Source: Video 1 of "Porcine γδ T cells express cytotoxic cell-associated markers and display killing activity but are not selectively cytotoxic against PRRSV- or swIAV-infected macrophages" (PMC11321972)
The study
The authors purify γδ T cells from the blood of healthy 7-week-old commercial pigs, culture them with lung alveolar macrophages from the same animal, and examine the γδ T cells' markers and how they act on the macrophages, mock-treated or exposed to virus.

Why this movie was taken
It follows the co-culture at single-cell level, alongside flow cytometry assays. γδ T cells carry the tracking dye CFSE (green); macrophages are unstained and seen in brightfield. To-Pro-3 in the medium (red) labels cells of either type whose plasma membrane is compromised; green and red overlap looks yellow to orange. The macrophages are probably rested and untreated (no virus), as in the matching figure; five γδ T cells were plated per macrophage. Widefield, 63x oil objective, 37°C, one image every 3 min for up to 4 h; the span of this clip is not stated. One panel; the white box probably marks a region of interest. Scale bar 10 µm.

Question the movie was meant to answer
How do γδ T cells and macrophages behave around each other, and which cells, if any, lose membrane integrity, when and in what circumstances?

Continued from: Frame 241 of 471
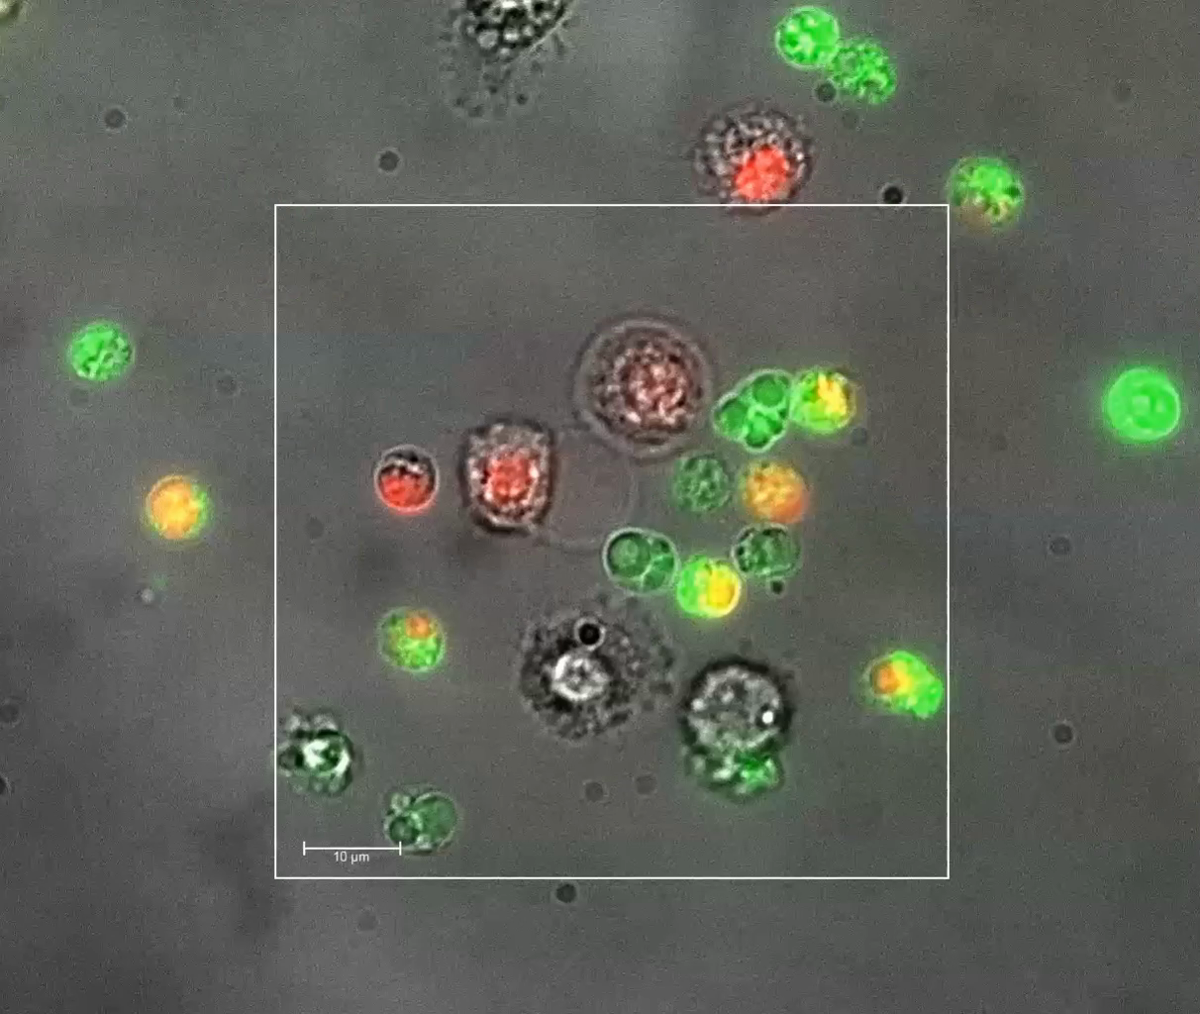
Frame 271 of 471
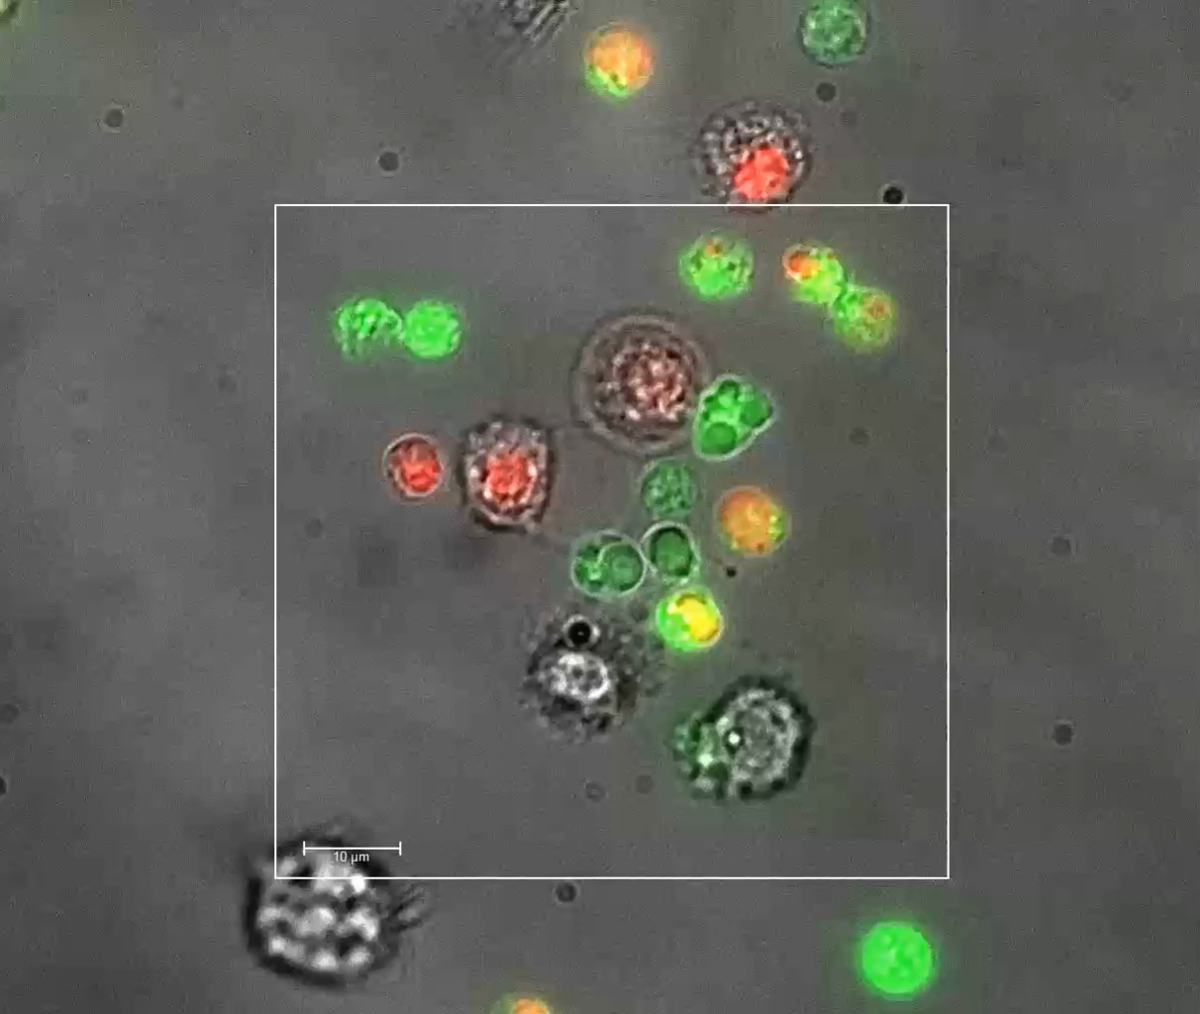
The left macrophage's uptake of To-Pro-3 is levelling off, roughly half an hour after it began: its signal rises a little more, then stops climbing. That suggests the dye has nearly saturated its accessible nucleic acids. Its bulge is fainter but still about 8 µm deep, so it has not collapsed.

An unlabelled macrophage that passes through the γδ T cell group does not form a lasting conjugate. It enters at right, next abuts a To-Pro-3-negative T cell and its dead neighbour, and is gone from there one image later, probably within 6 min, with no dye uptake. A macrophage at lower left may be the same cell. T cell pairs and already labelled T cells shift down and left together, again favouring drift.

The recently ragged T cell in the group probably becomes a smooth, CFSE-poor compartment within a thin halo, still excluding To-Pro-3, which fits bleb expansion before membrane failure. A lobed T cell now touches the faintly labelled macrophage, equally dye-free.

The lower-right macrophage again turns with its CFSE beads and bright inclusion. The spread macrophage draws in its margin, so its shape stays dynamic; neither admits To-Pro-3.

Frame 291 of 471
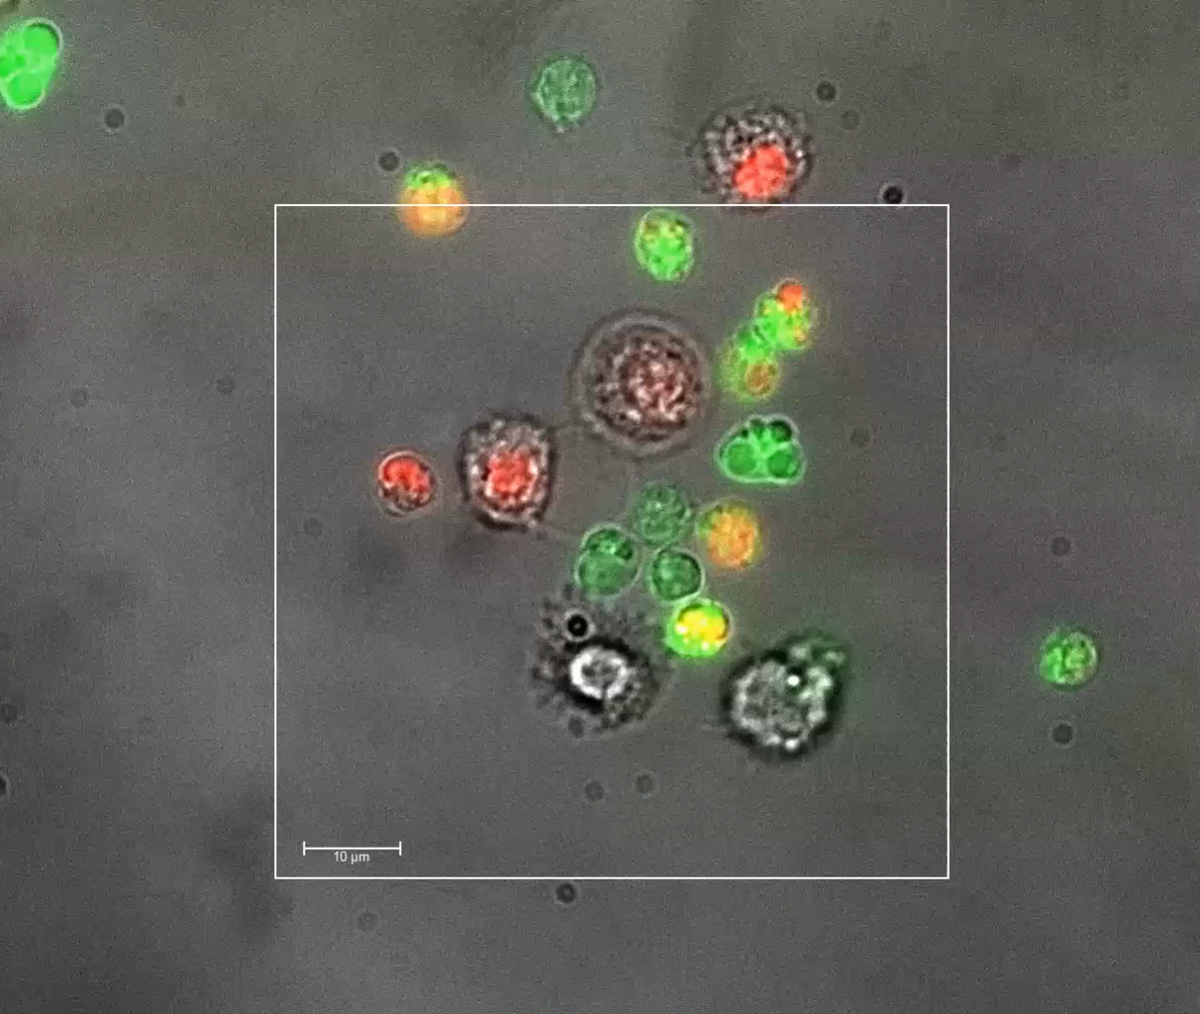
The contact between the lobed γδ T cell and the faintly To-Pro-3-labelled macrophage was brief. The T cell separates, turns and keeps its lobes while still excluding To-Pro-3, and the macrophage's signal does not change. Two joined, already damaged T cells approach the same flank, then pivot away, so this macrophage neither captures dying cells here nor is visibly harmed by them.

Below, the T cell with the smooth compartment first becomes angular, then round and granular. This weakens my reading of steady bleb expansion: reversible blebbing or simple rotation fits better, and its membrane still excludes the dye.

The left macrophage's bulge keeps its size as a faint arc, and its To-Pro-3 no longer rises. The spread macrophage draws its granular contents into a compact centre, while the lower-right one shifts and turns with its CFSE beads; both remain intact. A dead and an unlabelled T cell above the group both travel leftward by roughly 20–30 µm, again favouring drift.

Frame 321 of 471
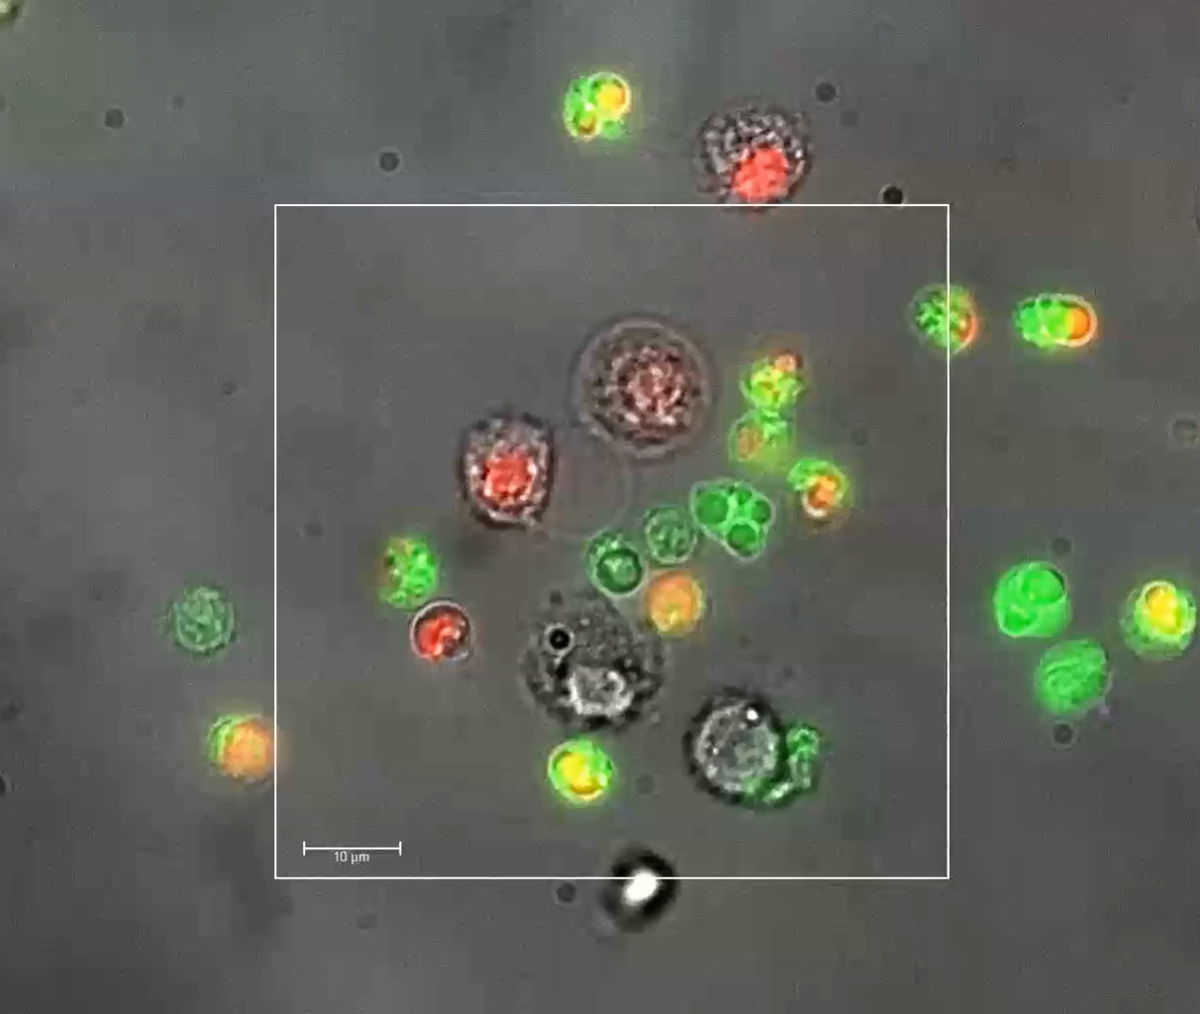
The lower-right macrophage still seems not to have enclosed its CFSE-bearing partner. It rounds up while the beaded material swings underneath, then projects sideways as a lobe well outside the cell body. This favours a tethered, probably apoptotic T cell or fragment, and argues against my earlier case for engulfment. The spread macrophage flattens again into a broad granular disc, but does not hold the dead T cell at its margin, which slips past and ends up beneath it.

The lobed γδ T cell renews contact with the faintly labelled macrophage for two new images, then separates. It still excludes To-Pro-3, and the macrophage's signal is unchanged, so I was too quick to call that encounter over.

On the left, an unlabelled T cell and a dead one travel roughly 60 µm in the same direction over probably 9 min, strong evidence for drift. One unlabelled T cell is no longer distinguishable in the central group, probably having left. Labelled newcomers were already damaged, and no tracked macrophage newly admits To-Pro-3.

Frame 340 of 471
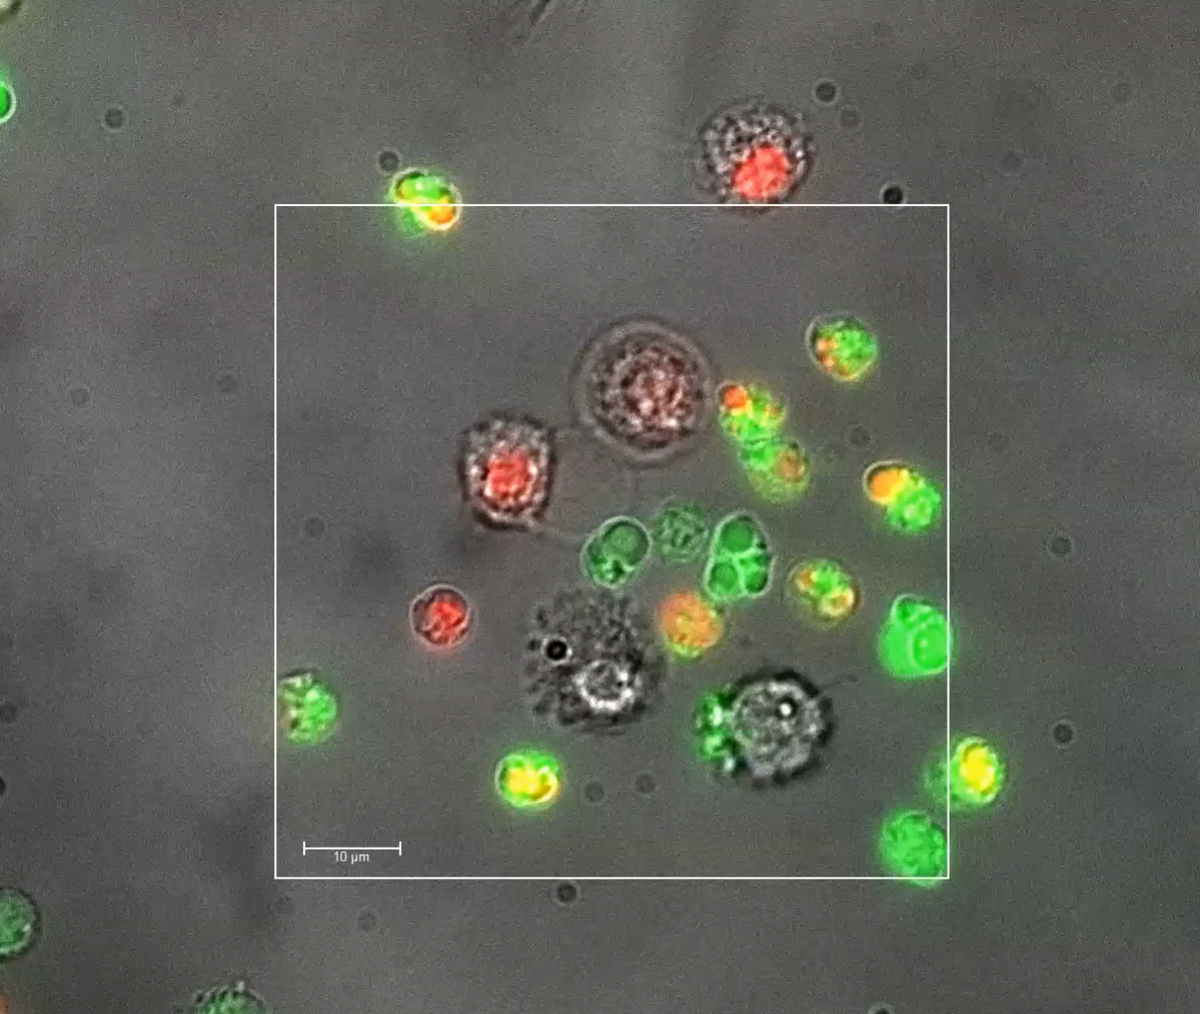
The lower-right macrophage repositions its CFSE-bearing partner without enclosing it. In the single new image, probably 3 min later, this macrophage has shifted about 4 µm and broadened, with a rougher margin and a fine process. The CFSE beads have switched to its opposite flank, while its bright inclusion stays near the same side. A simple flat turn does not fit well: the cell may have rolled, or the tethered material slid over its surface. Both still exclude To-Pro-3.

Intact and dead γδ T cells on the right are displaced down and left together, by roughly 10–25 µm, again fitting drift. Two joined To-Pro-3-positive T cells pivot so that one now abuts the faintly labelled macrophage, whose signal does not rise.

The bilobed T cell at the edge of the left macrophage's bulge lengthens, showing its large smooth compartment again, and the multilobed T cell turns. Both remain dye-free; the bilobed form has now lasted more than an hour, so it is not a brief prelude to membrane failure. The spread macrophage disperses its granules and stays intact, and the left macrophage's bulge persists as a faint arc.

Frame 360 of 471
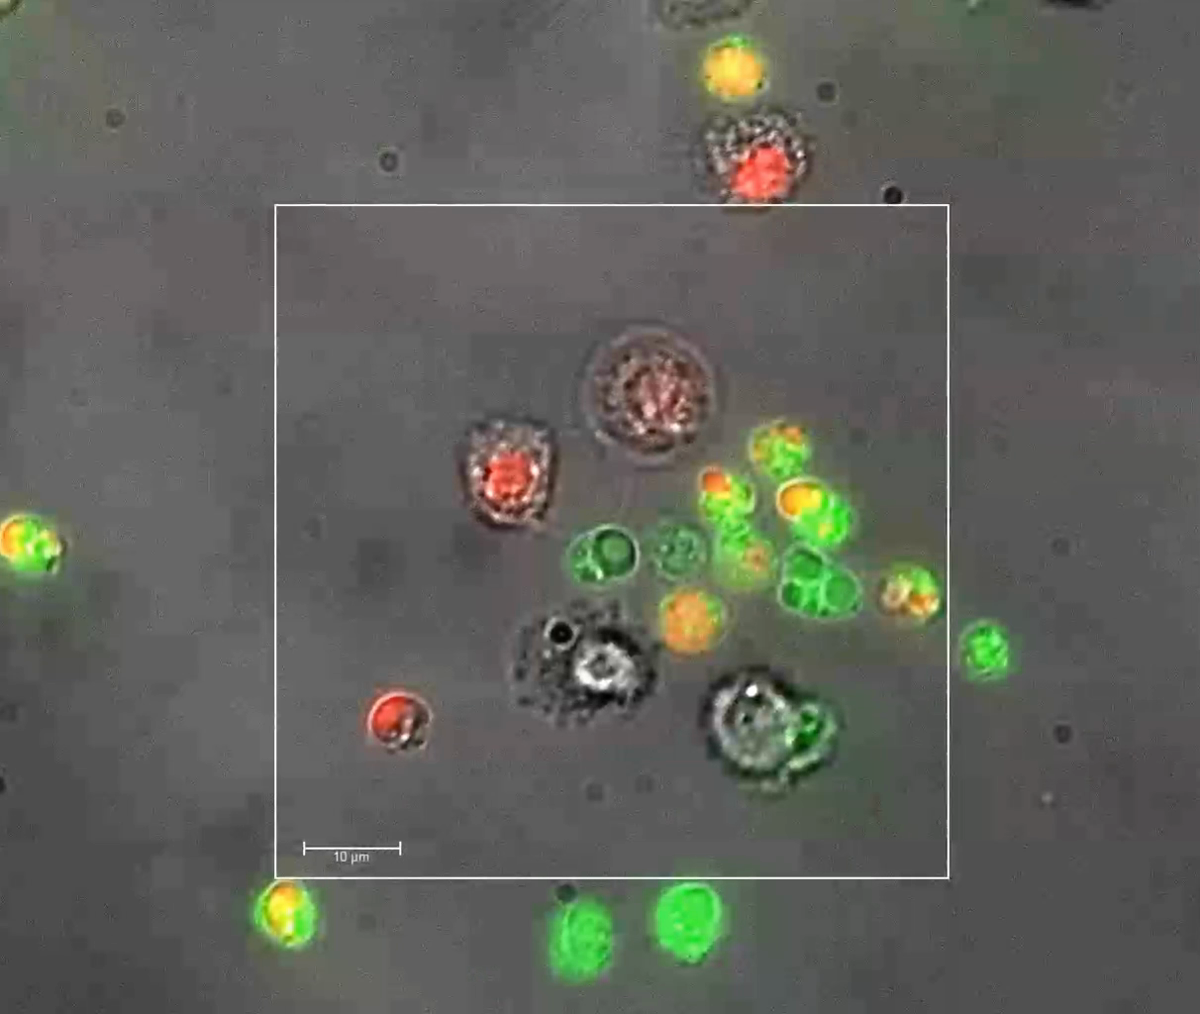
The lower-right macrophage may be wrapping its CFSE-bearing partner more closely. The beads leave one flank, CFSE is barely detectable in the first new image as the cell tapers, and in the second it reappears on the opposite flank, inside a granular rim continuous with the macrophage's outline. This reopens the case for engulfment, which I argued against too firmly, though a tethered body rotating over or under the cell could look the same. Both still exclude To-Pro-3.

Already dead γδ T cells collect beside the central T cell group. The joined pair leaves the faintly labelled macrophage and two other damaged bodies move in, while the lobed T cell and a dead neighbour shift roughly 9 µm the other way. Incoming cells may have pushed them, or local flow carried them; the lobed cell stays dye-free.

The spread macrophage gathers its contents into a bright centre but remains intact. No tracked macrophage newly admits To-Pro-3, so crowding by dead T cells is not promptly harmful.

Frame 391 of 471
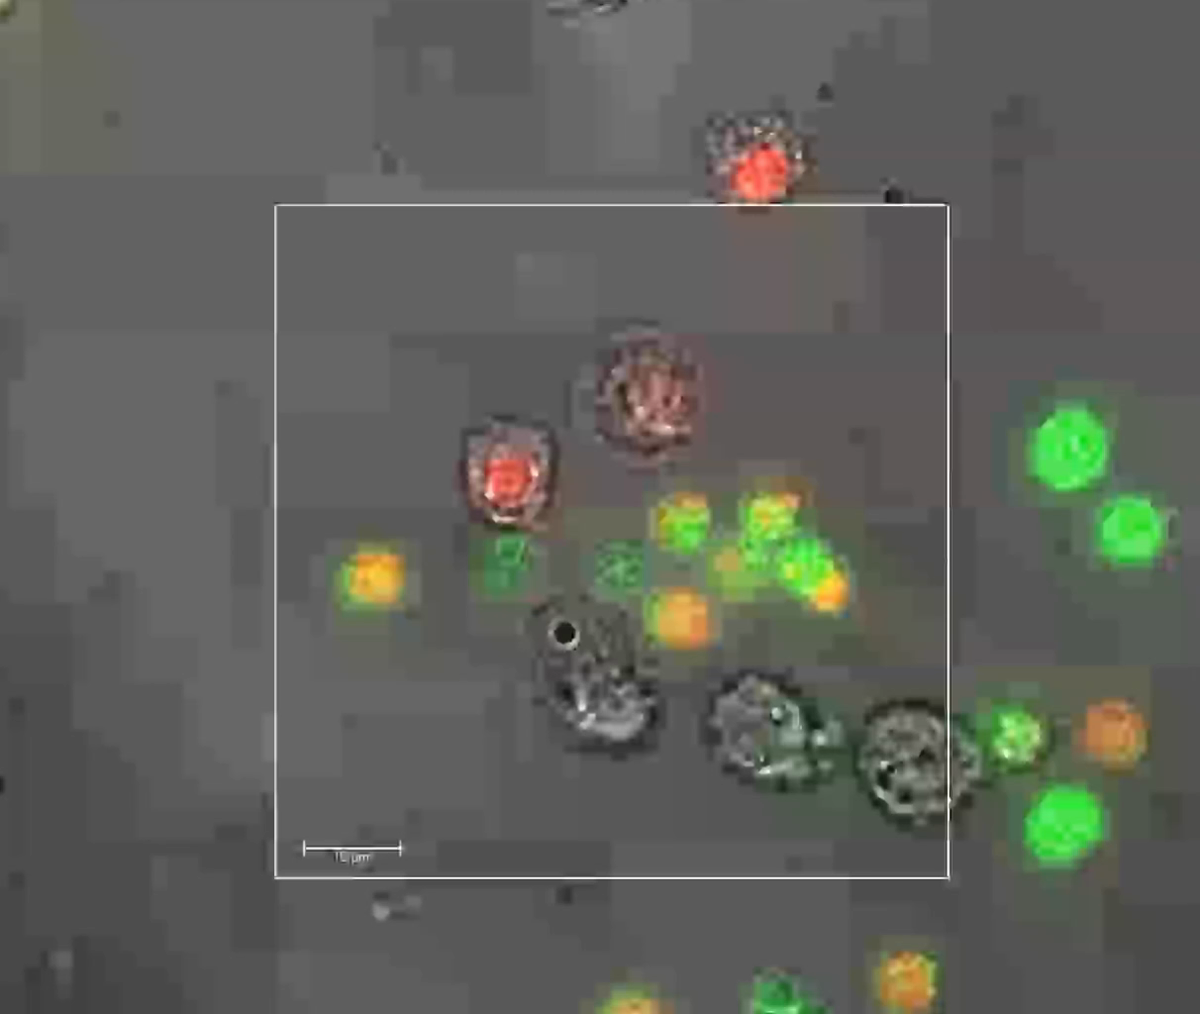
A newly arrived macrophage and its γδ T cell partner stay together without either admitting To-Pro-3. The macrophage enters at upper right with the CFSE-bearing cell on its flank, passes the central T cell group and stops beside the lower-right macrophage, covering nearly 20 µm between successive new images, probably 3 min apart. That is much faster than ordinary macrophage crawling, so drift carries it. The T cell sits first to its right, then below and then left, suggesting a tethered pair that rolls; in the last, heavily compressed image, the T cell on its right could be another one.

The lower-right macrophage's CFSE beads project from its left flank, then lie above, then swing back to the right. The close wrapping I considered last time was therefore not lasting, and tethering fits better. The multilobed T cell leaves the central group, briefly reaches these beads, then disappears, still dye-free. The spread macrophage narrows and elongates but stays intact, and no tracked macrophage newly admits To-Pro-3.

